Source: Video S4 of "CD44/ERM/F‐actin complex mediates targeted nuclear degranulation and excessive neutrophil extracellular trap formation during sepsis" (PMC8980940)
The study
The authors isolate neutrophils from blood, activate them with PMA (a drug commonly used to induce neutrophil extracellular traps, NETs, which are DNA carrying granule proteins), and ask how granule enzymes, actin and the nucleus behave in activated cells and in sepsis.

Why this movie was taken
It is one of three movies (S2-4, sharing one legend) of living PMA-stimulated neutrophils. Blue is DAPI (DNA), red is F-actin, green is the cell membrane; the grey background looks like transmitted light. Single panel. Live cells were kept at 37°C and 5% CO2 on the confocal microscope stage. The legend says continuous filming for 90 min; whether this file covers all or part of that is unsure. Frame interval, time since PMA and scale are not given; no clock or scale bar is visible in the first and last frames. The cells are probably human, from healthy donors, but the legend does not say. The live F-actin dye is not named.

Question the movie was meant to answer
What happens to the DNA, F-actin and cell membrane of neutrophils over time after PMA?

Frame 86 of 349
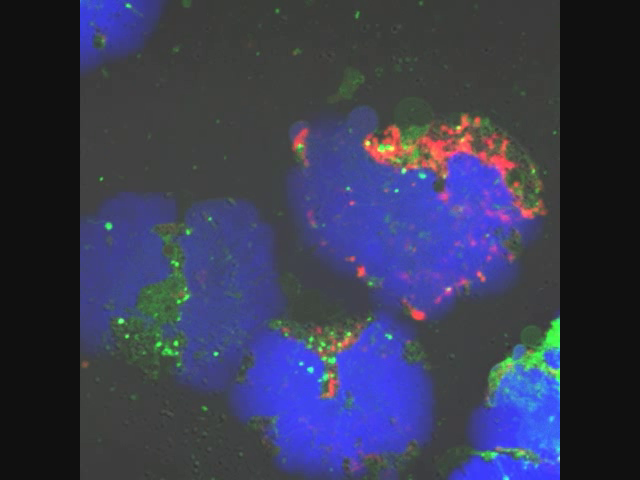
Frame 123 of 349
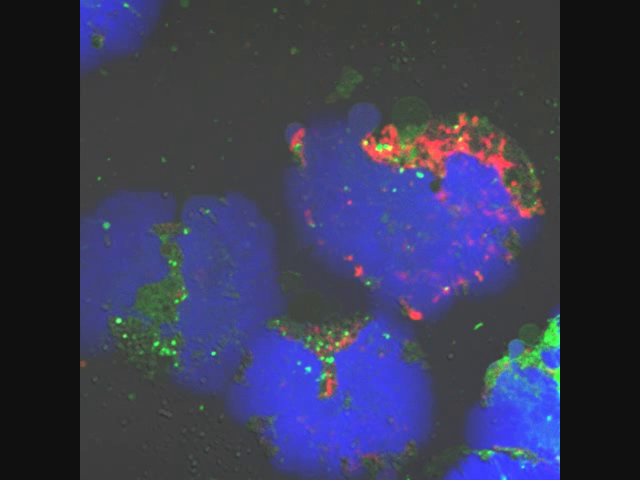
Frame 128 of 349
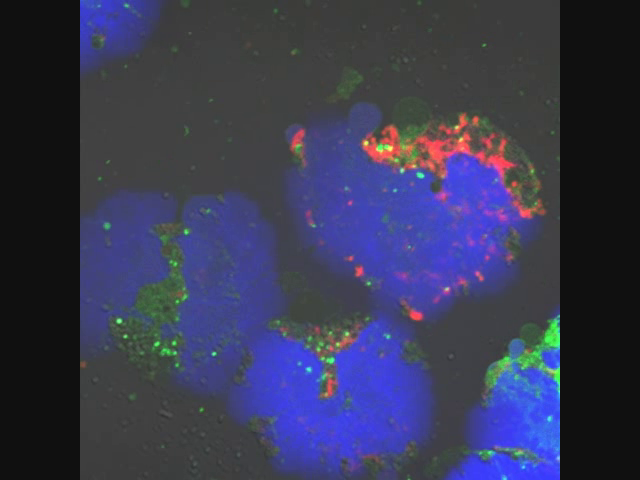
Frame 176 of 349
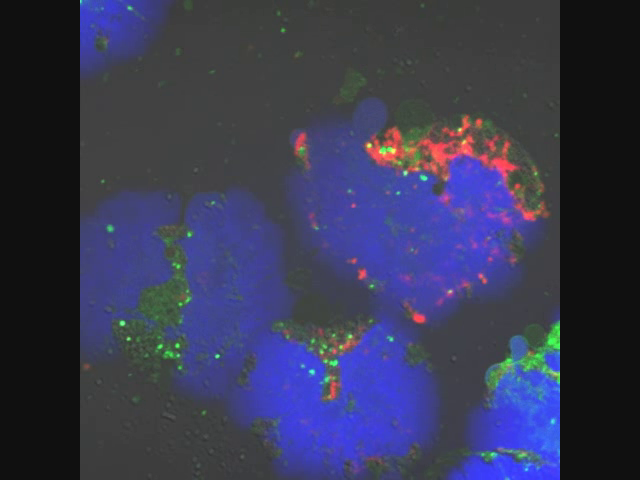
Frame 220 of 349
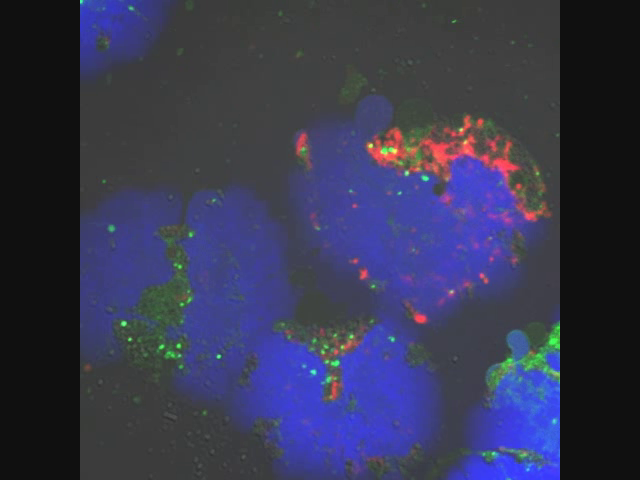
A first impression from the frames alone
A membrane-rimmed, DNA-filled bleb grows on a neck, then abruptly loses DNA signal but keeps its rim. Seen: a small DAPI-positive protrusion grows steadily into a rounded head on a narrow neck. Between two successive pictures near frames 326 to 332 it pales sharply and becomes slightly smaller, while its membrane-labelled rim stays and DNA in the cell body does not drop. Inference: the bleb breached, leaked dilute DNA or drained back through the neck. A membrane-bound DNA packet on a neck could be a local release route distinct from whole-cell rupture. DNA-filled vesicles are known from NET release under other stimuli, but shedding is not seen here.

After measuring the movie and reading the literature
A DNA-stained membrane bleb suddenly loses its dye
In one late-stage neutrophil, one balloon-like bleb filled with DAPI-stained (probably DNA) material lost about two fifths of that signal between two consecutive pictures without collapsing, while the fluid on its side of the field became slightly bluer, as if something had leaked.

First, what could not be tested: this is one event (1 of 2 measured blue lobes, one field), with one optical plane and no membrane-impermeant dye. The loss is measured; its cause is not.

PMA-treated neutrophils swell, loosen their chromatin and finally spill it. The membrane-rich cell at the right edge is already far along: in S3 its DNA bulges through a gap in the actin and membrane rim. A small bump on its upper edge, present from the first frame of S4, swells into a smooth head on a narrow neck. It looks blue once the blue channel is abruptly brightened at frame 44, so when it first held DNA is unknown.

The reported loss is real. Between the pictures starting at frames 326 and 332 the lobe loses 41% of its blue above the medium, about 22 times the usual variation, then holds steady. Green there does not fall. The body, other cells, neighbouring bubble and second lobe do not show it. A blind search ranks it by far the largest local blue loss in S4 and finds none in S3. No other movie shows a repeat, but only S3 was informatively measured.

Three things change in the same picture. Green is lost at the base of the neck. A crescent-shaped bleb beside it, nearly stationary before, moves outward. The medium on this side of the field turns slightly bluer, more than in any other interval relative to distant medium.

I favour a breach with partial escape, at about 55%. The evidence is mixed. The medium rise is lopsided, strongest toward the crescent and lower left, and hardly fades, so it may not come from this lobe. The loss stops at about 40%, and the crescent swells when pressure loss should let it relax. Neck rearrangement or exchange with the cell remains open, as does escape or altered fluorescence of the dye. Simple drainage fits poorly: area falls 5%, signal 43%.

The proposed release route distinct from whole-cell rupture is not supported, since chromatin had already passed this cell's rim. The paper reports only deformation, rupture and DNA release; figures 2 to 6 show no such bleb. Neubert et al. describe whole-cell rupture, and leukaemia cells leak DNA from nuclear vesicles. What is left as new is one timed, partial loss from a bleb that stayed inflated. I score it low. Repeats with an impermeant dye and fast z-stacks would decide.

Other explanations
1. NECK REARRANGEMENT OR DRAINAGE INTO THE SAME CELL (about 22%). For: the neck's green and the adjacent crescent bleb change in the same picture; the medium rise is strongest on the crescent side. Against: area falls 5% while content falls 43%, so exchange rather than bulk drainage would be needed, and the body below does not brighten.

2. DYE CHEMISTRY AFTER A HOLE OPENS (about 15%): free DAPI or DAPI on small molecules escapes, or ions or pH alter fluorescence. For: smooth interior, incomplete drop. Against: altered fluorescence alone does not explain brighter medium.

3. TILT OR FOCUS (about 5%). For: single plane. Against: green in the lobe does not fall; bubble, body and second lobe unchanged.

4. GAIN, BLEACHING OR VIDEO ARTEFACT (about 3%). For: blue jumps at frame 44 and background at 68. Against: only this lobe drops, and the level holds to the end.

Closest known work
PMC6138659 (Neubert 2018, passages opened), nearest: PMA neutrophils imaged live; swelling chromatin fills the cell and the membrane ruptures at one region. Same: membrane failure during PMA NET formation. Different: whole-cell rupture; no bleb that loses part of its content while staying inflated in the passages returned.

PMC5108337 (passages opened): promyelocytic leukaemia cells form chromatin-filled nuclear vesicles, seen in fixed cells and electron microscopy, and leak DNA when membranes break. Same: DNA-filled buds and leakage. Different: vesicles arise at the nuclear envelope inside the cell; no timed partial loss from one bleb.

PMC7502743: search entry only, background.

Left as new: the timed, partial, blue-only loss from one inflated bleb, seen once.

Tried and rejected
Focus or tilt: disfavoured by unchanged green in the lobe. Global gain: rejected by body, other cells and second lobe. Repeated or spliced frames: the drop is a lasting change between real pictures. Simple deflation: 5% area loss against 43% signal loss. Start at frame 86: the bump is present from frame 1. The lobe-centred halo that I first proposed did not hold: it is lopsided. Failed measurements not used: fixed boxes while the lobe was small, one rim measure, and the top-lobe trace before about frame 160.

